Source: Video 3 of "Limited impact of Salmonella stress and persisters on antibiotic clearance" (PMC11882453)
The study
The authors measure how fast antibiotics damage and kill Salmonella under conditions resembling infected mouse tissue, comparing colony counts with real-time imaging of single cells.

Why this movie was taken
To follow single cells during and after a drug exposure that imitates the situation in mice. Salmonella enterica serovar Typhimurium (SL1344 background) grow in a microfluidic device at 37 °C in nutrient-poor medium, receive enrofloxacin (a fluoroquinolone) at declining concentrations for 7 h, then stay in drug-free nutrient-poor medium. They carry RecA(R29A)-mCherry expressed from the recA promoter: compact foci mark DNA double-strand breaks, and overall brightness rises when the SOS response is induced. Single panel; red fluorescence, apparently Laplacian-filtered and shown in false colour (dark blue low, white high). Images were acquired every 1 min. Printed clock, read as h:min, runs from -01:00 to 32:48; zero is presumably the start of drug exposure. Scale bar unlabelled (5 µm in the related figure; not confirmed for the movie).

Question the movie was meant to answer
Do RecA signal, cell shape and division change during and after exposure, when, and in which cells?

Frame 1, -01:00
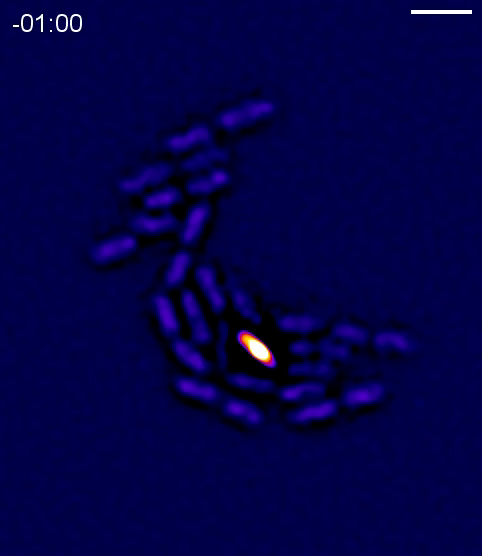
This microcolony of *Salmonella* is growing without drug, and nearly all of its roughly 30 cells keep the SOS response low. They are short, separate rods with faint, mostly diffuse RecA-mCherry. They probably descend from one or a few founders, though no division is visible in a single frame.

RecA normally sits in the cytoplasm at a basal level because the LexA repressor restrains its promoter. At a double-strand break, RecA assembles on the resected single-stranded DNA to drive homologous repair. That filament also triggers LexA self-cleavage, which raises RecA and, in *Salmonella* too, the division inhibitor gene sulA (PMC8072944). Enrofloxacin will probe this circuit by trapping gyrase and topoisomerase IV on cut DNA. Breaks should appear as compact foci, SOS induction as brighter cells, and blocked division as filaments.

One cell in the lower cluster is already far brighter than its sisters, an hour before the presumed exposure. Spontaneous damage, such as a collapsed replication fork, probably induced its SOS response; undamaged *Salmonella* cultures do contain a small SOS-on subpopulation (PMC8072944). A dying or otherwise abnormal cell could look similar. It is no longer than its neighbours, so it shows no filamentation, and its saturated signal could conceal a focus. Filtering darkens its surroundings, so the dimness of adjacent cells need not mean less RecA.

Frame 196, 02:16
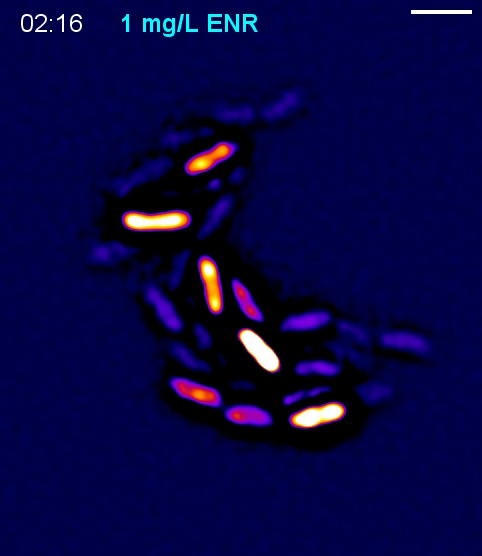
Enrofloxacin is breaking DNA within minutes, and the cells hit first are the ones that then induce SOS. During the drug-free hour no cell shows a distinct compact RecA spot. Under 5 mg/L, spots appear one by one: weakly in a rod near the centre by 00:12, in the upper horizontal rod at 00:16, in another upper rod around 00:20–00:28, in the slim rod above the already bright cell and in a lower rod at 00:28, and in a lower left rod at 00:56. Most vanish within about 10 min, close to the lifetime of RecA repair structures in *E. coli* (PMC8443446), although a rod tipping on end could mimic a spot.

Whole-cell RecA-mCherry starts rising only at about 00:52–01:00, while the drug is still at 5 mg/L, so the step to 1 mg/L did not trigger it. The four cells leading that rise had all shown spots, and all six cells with spots are brightening by 02:16. The delay probably combines LexA cleavage, RecA synthesis and mCherry maturation. Cells may differ in replication forks or break number; dim cells are not necessarily undamaged, especially as filtering darkens bright cells' neighbours.

The outermost upper cell separates into two around drug onset. Afterward, several bright cells lengthen modestly without separating, suggesting growth continues while division is delayed. The already bright cell also lengthens, making early death less likely.

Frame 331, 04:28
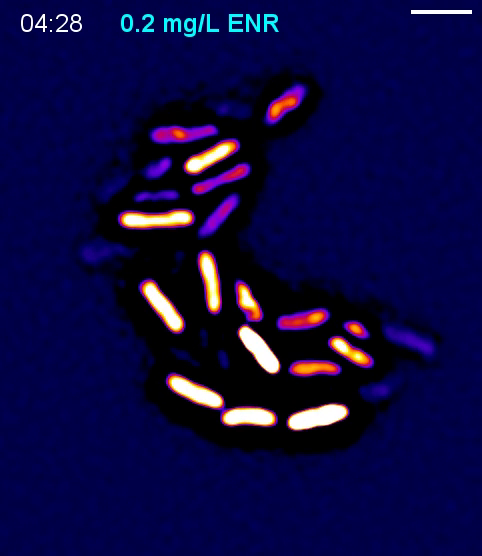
Enrofloxacin has now pushed more than half of the colony into SOS, about 19 of 30 cells against 11 at 02:16, so many cells that were dim then were late responders rather than undamaged. Two cells at the lower left climb steadily from weak RecA-mCherry to saturation, whereas several upper cells brighten clearly only after about 03:44. At least three of these upper cells first gather RecA into a compact spot, from 02:44, 03:12 and 03:24, and only later brighten along their length, the same order as in the first responders. Late induction here therefore probably follows late breaks, not just slow expression. The first of these spots appears before the drug falls from 1 to 0.2 mg/L, so the step-down was not the sole trigger.

RecA stays dynamic: one cell right of centre shows a compact spot at 02:36, none at 03:00, then one again at 03:24. This could reflect repair and renewed breakage, or RecA structures moving through focus.

The brightest cells lengthen only slightly over two hours, and none clearly divides. Growth is therefore slow, and a SulA-type division block remains plausible but unproven. About a dozen cells, some peripheral and some inside the colony, are still near basal or hidden beside bright neighbours.

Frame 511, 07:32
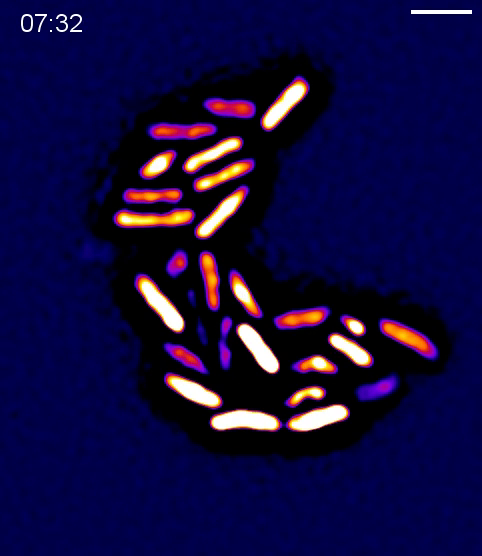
SOS induction now reaches almost the whole colony, about 27 of roughly 30 cells, and it kept spreading while enrofloxacin fell to 0.04 mg/L and was then withdrawn. Late responders, including the outermost upper cell, a neighbouring diagonal cell and the cell at the right tip, climb steadily from weak RecA-mCherry. A slim cell just above the bottom row, visible as a near-basal rod before exposure and then lost in the filtered shadow of its bright neighbour, re-emerges at 05:32 and brightens strongly by 07:32. Lingering breaks and delayed expression probably both contribute.

Two early responders, one in the upper group and one near the centre, instead dim gradually from saturation. Successful repair could let LexA re-accumulate while RecA is diluted or degraded, but failing synthesis or bleaching could also lower the signal. Several lower cells remain saturated. The cell right of centre still shows shifting RecA clumps, suggesting unfinished damage processing.

Some SOS-positive cells lengthen by roughly a quarter, without clear division, strengthening the case that growth continues under a division block. Half an hour without drug is too short to judge recovery.

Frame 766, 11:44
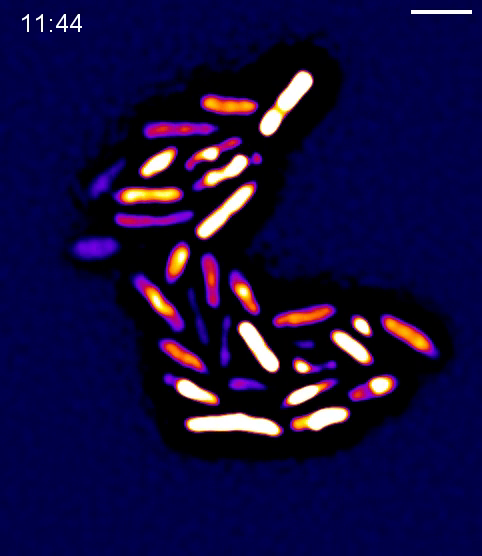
More than four hours after enrofloxacin was withdrawn, the colony is still in SOS, so removing the drug has not quickly restored normal physiology. Late responders keep inducing: the cell near the lower right edge rises from weak to strong RecA-mCherry and develops a bright polar mass by 11:44, and two barely detectable cells at the left margin become visible. Unrepaired breaks, or delayed expression after earlier damage, probably sustain this.

Other cells move the opposite way. The long diagonal cell at lower left falls from saturation, keeping a brighter centre, which fits partial recovery but also failing synthesis. Several bright lower cells retain RecA in one region while an end dims, and the slim cell above the centre shifts its bright mass between ends, suggesting RecA structures are still reorganising.

The bottom left cell lengthens by about 40% without dividing, strengthening the case for filamentation. The outermost upper cell gains a RecA-poor band, faint at 09:20, gone at 09:40 and strong again from 10:20. The band slides from near mid-cell toward the inner end by 11:20, so it more likely marks RecA masses rearranging along the cell than a fixed septum.

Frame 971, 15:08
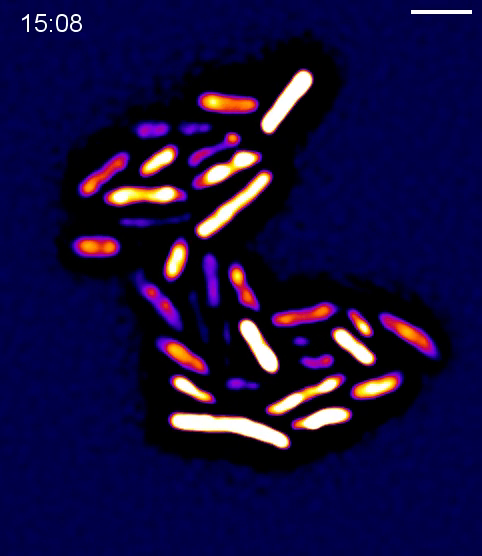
The colony is splitting into divergent fates eight hours after enrofloxacin was withdrawn: some cells are still entering SOS, some sustain it while elongating, and others lose RecA-mCherry. The two left-margin cells climb from weak to moderate signal; one shows a compact spot at 12:20 that later spreads, consistent with late breakage and then induction. Residual poisoned gyrase, or old lesions met by slow replication forks, could explain this delay.

The bottom left cell lengthens by about 30% and bends, as does the long upper diagonal cell without bending, so both remain metabolically active while division is blocked. Two late responders now join them: the horizontal rod in the upper left grows by about a fifth, and the slim cell just above the bottom row extends clearly along its axis. Filamentation is therefore spreading after the drug has gone. Meanwhile the early-responding lower-left diagonal cell and several central cells keep dimming, which fits either repair or failing synthesis.

One dimming upper cell has a gap from about 12:20 that persists to 15:08. It may have divided as SOS eased, although uneven RecA could mimic this. In contrast, the outermost upper cell's RecA-poor band is gone by 12:36, so no division was completed there.

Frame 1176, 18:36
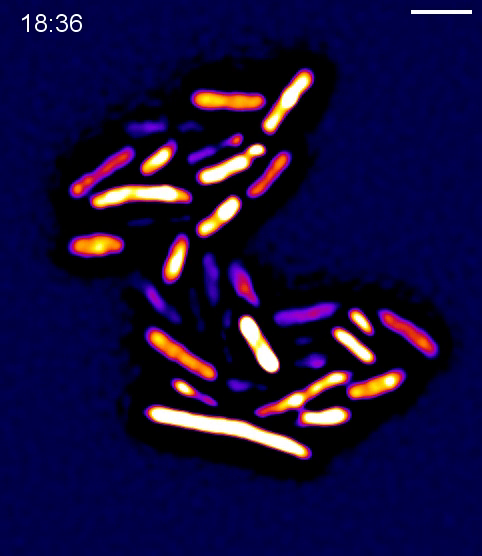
Some damaged cells are resuming growth and division about nine hours after enrofloxacin withdrawal. The long upper diagonal cell, still a saturated filament, separates into two between 15:44 and 16:20, so its division block was reversible and lifted before its RecA-mCherry fell. The outer daughter then loses RecA steadily while its sister stays bright, perhaps because one chromosome was repaired and the other inherited residual breaks.

A second lower-left diagonal cell, a late responder lying below the one that faded earlier and never saturated, lengthens by about 65% at steady, moderate RecA. The two uppermost-left rods and the top horizontal cell also grow by about a quarter. The bottom left cell lengthens by more than a third, and the slim cell just above it by about a quarter; neither divides or clears its RecA, which fits growth under a persistent SulA-type block.

Other cells show no such revival: the first lower-left diagonal cell and several dim central ones fade without elongating and may be dying or inactive. The saturated cell that was already bright before exposure gains a RecA-poor middle by 18:00, which could precede division, but a similar band elsewhere faded without one.

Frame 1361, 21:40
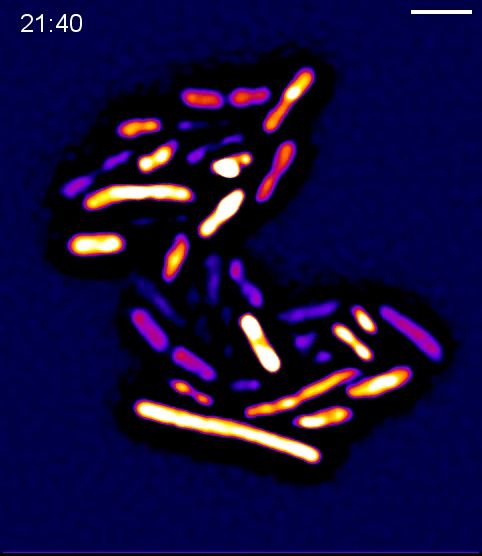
Recovery is spreading: two more cells finish dividing, more than twelve hours after enrofloxacin withdrawal. The second lower-left diagonal cell, constricted by 19:16, and the top horizontal cell, constricted by 19:36, are separate pairs by 20:08. All four daughters then lose RecA-mCherry, as expected if completed repair lets LexA re-accumulate, SulA-type inhibition lifts and RecA is diluted. The dimming outer-left diagonal rod is also parting by 21:40, and the right-tip cell dims while lengthening slightly.

Others remain in trouble. The dim cell left of the top pair gains a compact RecA spot by 20:08, then brightens along its length, suggesting a late break followed by SOS. Three filaments keep growing by about 15–20% without dividing: the bottom one, the slim one just above it and the horizontal one in the upper left. The cell that was bright before exposure loses and regains its RecA-poor middle, so that band did not foretell division here.

One saturated upper cell's elongated signal shrinks into a rounded mass by 21:08, with a small piece beside it. Envelope failure or RecA aggregation could explain this, as could the cell tilting; death is not established.

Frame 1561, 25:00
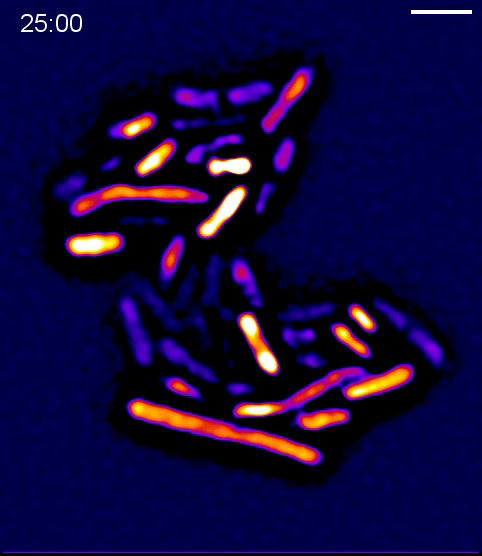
Recovery is now the dominant trend: more cells grow, divide and let RecA-mCherry fall, as expected when repair removes the SOS signal. The long cell on the right flank of the upper group constricts at 22:12 and is two by 22:48, and both daughters then dim. The right-tip cell has dimmed and appears to be splitting by 25:00. The lower-left daughters each lengthen by about 30%, so they are truly growing.

The three filaments show that falling RecA is not enough for division to return. The upper-left one lengthens by about a quarter while losing saturation, the slim one above the bottom row by about a fifth, and the bottom one dims along its length but barely grows; none divides. High RecA does not forbid division either, since the long upper diagonal cell split while saturated. SulA-type inhibition may outlast the RecA peak in filaments, though failing synthesis could also dim the bottom cell.

Several short cells stay strongly induced without clear elongation, including the one already bright before exposure, probably with unrepaired damage. The rounded upper cell becomes a bent, then straight rod from 23:20, so tilting now explains it better than envelope failure.

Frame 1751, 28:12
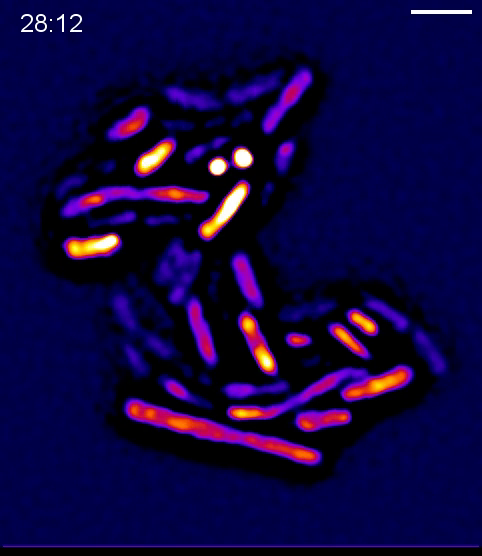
Repair and new damage now run side by side, more than 20 hours after enrofloxacin withdrawal. A previously near-basal rod left of the two-lobed cell that was bright before exposure begins to brighten around 26:04 and steadily raises RecA-mCherry along its length while growing by about a quarter. To the right of the two-lobed cell, a weakly labelled cell gathers RecA into a compact spot that strengthens and fades repeatedly, from 25:20 through 27:44. Both fit late breaks, perhaps when forks meet old lesions, although aggregation, or tilting of a small cell, could also make the spot.

Recovery continues elsewhere: the outer lower-left daughter constricts by 25:32 and appears as two by 26:36. Its sister narrows in the same period and seems to part by about 27:16. That lineage is therefore dividing a second time, so repair was good enough to restore cycling. All three filaments lose RecA without clear division; the bottom one still barely grows.

The saturated upper dumbbell separates into two round bodies by 26:04. They may be short daughters standing on end, since one briefly lengthens at 27:40. RecA condensing at the two poles of a single cell remains possible.

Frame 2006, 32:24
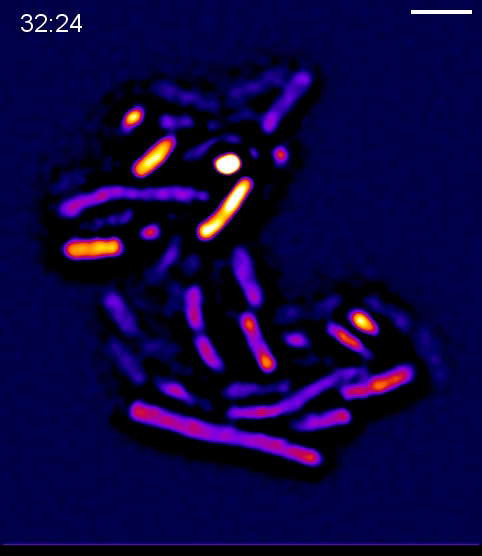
Damage is still appearing about 25 hours after enrofloxacin withdrawal, but some late SOS responses now end quickly in division. The rod left of the two-lobed cell brightens until about 30:20, lengthens by roughly a third, and is two cells by 31:00. Both daughters then dim, so its late damage was probably slight and repaired.

Beneath the upper-left filament, weakly labelled cells show compact RecA spots from about 29:20. One peaks at 30:20 and is nearly gone by 31:40, while another brightens to a peak near 31:50. A daughter on the right flank of the upper group, which had dimmed after division, also condenses to a spot at 29:28, looks like a short rod again at 31:20, then returns to a spot. Breaks forming and being repaired would fit, and would mean that recovered lineages are not free of damage, but tilting or movement through focus could mimic all of this.

All three filaments keep losing RecA-mCherry without dividing. None elongates by more than a few percent, so growth dilution cannot explain the fading; proteolysis, failing synthesis or bleaching could.

The two round bodies reconnect by 29:36 and become one compact mass, so my suggestion of separate daughters was probably wrong; RecA at the two ends of one tilting cell fits better. The long diagonal cell below them remains saturated, with SOS unresolved.

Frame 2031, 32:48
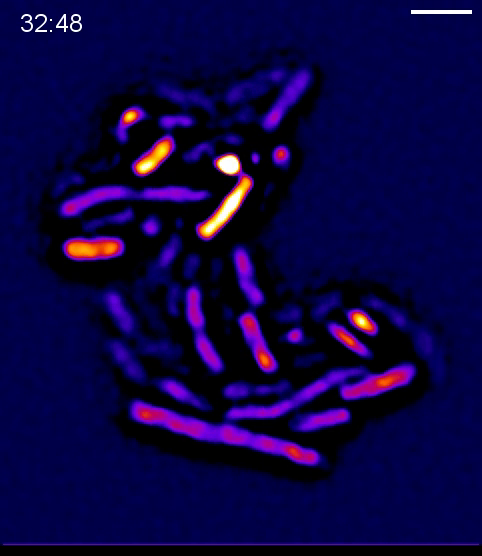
The colony ends with mixed fates almost 26 hours after enrofloxacin withdrawal, and these last 24 minutes bring no clear new division or SOS induction, as expected when growth and RecA turnover take hours. The saturated diagonal cell and the compact mass above it remain strongly SOS-positive, probably with damage they cannot repair, while the daughters of recovered cells stay dim.

The upper-left filament shows a RecA-poor band near its middle, clearest at 32:48. This could be the start of division as SOS eases, but similar bands have faded before. The bottom filament neither grows nor divides.

RecA in the small spot beneath the upper-left filament weakens unevenly, which fits repair or movement through focus. The bright spot in the outermost upper-left cell gains a dim tail from 32:36, so RecA may be concentrated at one end of a tilting rod. RecA alone cannot show which persistently bright or faded cells are still viable.

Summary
In *Salmonella*, RecA assembles on DNA exposed at breaks and triggers LexA cleavage, which induces SOS genes including recA. Before exposure, nearly all cells in this microcolony keep RecA-mCherry low; one is already bright. Enrofloxacin, which poisons gyrase and topoisomerase IV, produces short-lived compact RecA spots from about 00:12, and the cells that show them are among the first to brighten, from about 00:52. Induction is uneven: about 11 of 30 cells are clearly bright at 02:16, 19 by 04:28 and 27 by 07:32. Removing the drug at 7 h does not end it. Late responders keep brightening past 11:44 while some cells elongate without dividing, probably under a SulA-type block. A long cell divides while still saturated by 16:20, two more cells by 20:08 and another by 22:48, and several daughters then lose RecA, as repair would predict. One lineage appears to divide again by 26:36. Compact spots and SOS induction still arise after 25 h, suggesting lingering or renewed damage. At 32:48, dim recovered lineages lie beside three undivided filaments and short cells still strongly induced.

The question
The movie answers partly. RecA signal clearly changes: low in most cells at -01:00, high in almost all by 07:32, then reduced in many by 25:00 and 32:48, with wide differences between cells. Shape changes in a subset: the bottom cell lengthens about threefold between 05:12 and 18:36, and an upper-left cell and a slim cell above the bottom row become filaments later, whereas others barely lengthen. Clear division is absent during most of the exposure and returns in some cells from 15:44–16:20, then 19:36–20:08, 22:12–22:48 and 31:00. Breaks early in the exposure are visible as spots that precede SOS in the same cell; later break timing is less certain, because saturation, filtering and tilting can hide or mimic foci. Survival is not answered: in *Salmonella*, SOS-on and SOS-off populations can both contain live and dead cells (PMC8072944), so neither brightness nor fading shows viability. This is also one colony, and the study's untreated movie (Supplementary Video 1) covers only about five hours in this medium.

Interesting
1. The cell already SOS-positive at -01:00 can be followed throughout as the two-lobed cell: it roughly doubles in length, stays bright at 25:00, dims by 32:48 and never clearly divides. In Supplementary Video 1 a moderately bright untreated cell instead dims and becomes two by about 02:30. Prior SOS may mark chronic damage rather than protect. Moderate confidence in the sequence, low in the cause: one cell, initially far brighter than the untreated example. Test: track many pre-induced cells with a viability readout.

2. The bottom filament fades between 25:00 and 32:48 without elongating, so RecA loss is uncoupled from growth dilution. Proteolysis, failing synthesis or bleaching could explain it. The fading is clear, its cause unknown. Test: add a constitutive fluorophore and membrane-integrity dye, and compare a protease mutant.

3. A near-basal rod induces SOS from about 26:04, 19 h after withdrawal, then divides by 31:00 and its daughters dim. A dormant lesion may become a break only when replication resumes, then be repaired. Moderately confident in the sequence, low in the cause; spontaneous damage is possible, since single untreated cells in Supplementary Video 1 also brighten. Test: label replisomes and compare late SOS rates with untreated colonies.

